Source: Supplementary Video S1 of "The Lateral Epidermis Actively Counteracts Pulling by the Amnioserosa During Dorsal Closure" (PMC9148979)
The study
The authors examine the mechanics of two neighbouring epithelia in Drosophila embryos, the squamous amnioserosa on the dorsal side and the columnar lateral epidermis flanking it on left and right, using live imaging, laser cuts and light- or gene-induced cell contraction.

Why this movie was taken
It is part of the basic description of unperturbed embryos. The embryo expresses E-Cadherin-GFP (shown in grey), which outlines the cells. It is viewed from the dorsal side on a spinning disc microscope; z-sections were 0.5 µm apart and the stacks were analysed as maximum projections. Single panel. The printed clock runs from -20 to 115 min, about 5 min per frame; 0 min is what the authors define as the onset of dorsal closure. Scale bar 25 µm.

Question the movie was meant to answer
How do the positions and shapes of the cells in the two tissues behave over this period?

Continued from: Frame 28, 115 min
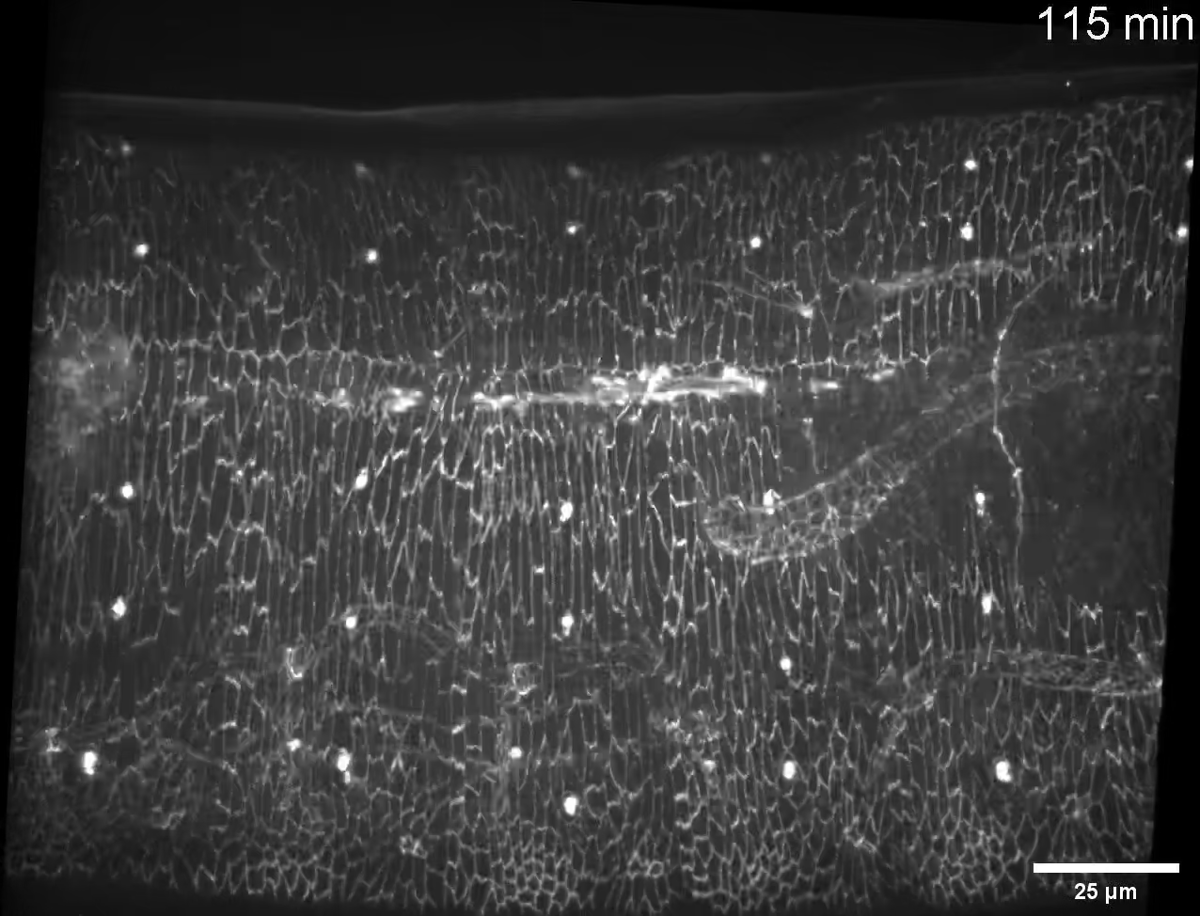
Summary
Dorsal closure replaces a squamous amnioserosa with joined epidermis. In earlier studies, amnioserosa contraction, an actin cable and zippering drive it; only E-Cadherin junctions are labelled here, so forces are inferred. From about -15 min many wavy amnioserosa junctions straighten, first with little net closure and continuing to about 25 min; in other amnioserosa movies straighter junctions generally carry more tension (PMC10775355). By 20 min the visible epidermal flank moves dorsally, and by 40 min both flanks advance and amnioserosa cells narrow, while a few shrink away, probably by ingression. At 55 min the opening is about 70 µm wide and eye-shaped; each edge continues inward at about 1 µm/min until roughly 65 min, then somewhat slower. Zippering is clear from 65 min and dominates by 85 min, when long, shallowly angled edges meet. Amnioserosa cells flatten first at the margins and ends; a few central ones stay open until 95 min. By 105 min only a narrow bundle remains, and by 115 min a fine midline seam is maturing beside bright remnants, probably internalised.

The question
Amnioserosa cells start broad, many elongated across the embryo (-20 min), then lose width and lie along its long axis (40–70 min), finally becoming slivers (85–95 min). Epidermal cells move dorsally throughout closure. Those near the edge lengthen toward the midline: on one flank the distance from the edge to a bright spot grows from about 19 to 26 µm between 40 and 65 min. From about 70 min the epidermis mostly travels as a sheet, and cells nearest the seam shorten at 95–105 min. The two tissues thus move together but deform in opposite senses, without this establishing which drives which. The movie answers clearly in outline, but only partly in quantity: it shows one embryo, early epidermis is largely hidden, and projections distort curved flanks.

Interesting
Bright epidermal spots repeat about every 25–32 µm at 55 min, widening to about 35–40 µm by 115 min, and lie within roughly 4 µm of their counterparts across the opening at 55 min, before those flanks meet, and within about 3 µm at 90 and 115 min. Segment matching may therefore largely precede contact. The register is fairly clear; their identity as sensory organs is a guess. Sensory-organ and segmental markers, with tracking after local seam disruption, would test both.

The curved mesh beneath one end moves relative to the overlying tissue and by 115 min appears as a tube bending to one side. It may be the hook-shaped hindgut (PMC11486408). Smaller paired meshes advancing under both leading edges from 0 to 30 min better match the described course of the anterior Malpighian tubules (PMC2941037). Independent movement is likely, identities uncertain; hindgut and tubule reporters with depth-resolved imaging would settle them.

Bright remnants persist at 115 min beside the seam. The amnioserosa is known to ingress and degenerate (PMC12402285), and its compressed cells may retain E-Cadherin after internalising; this is probable, but projection hides depth. Amnioserosa-specific labelling, a caspase sensor and longer imaging would show where and when they are cleared.

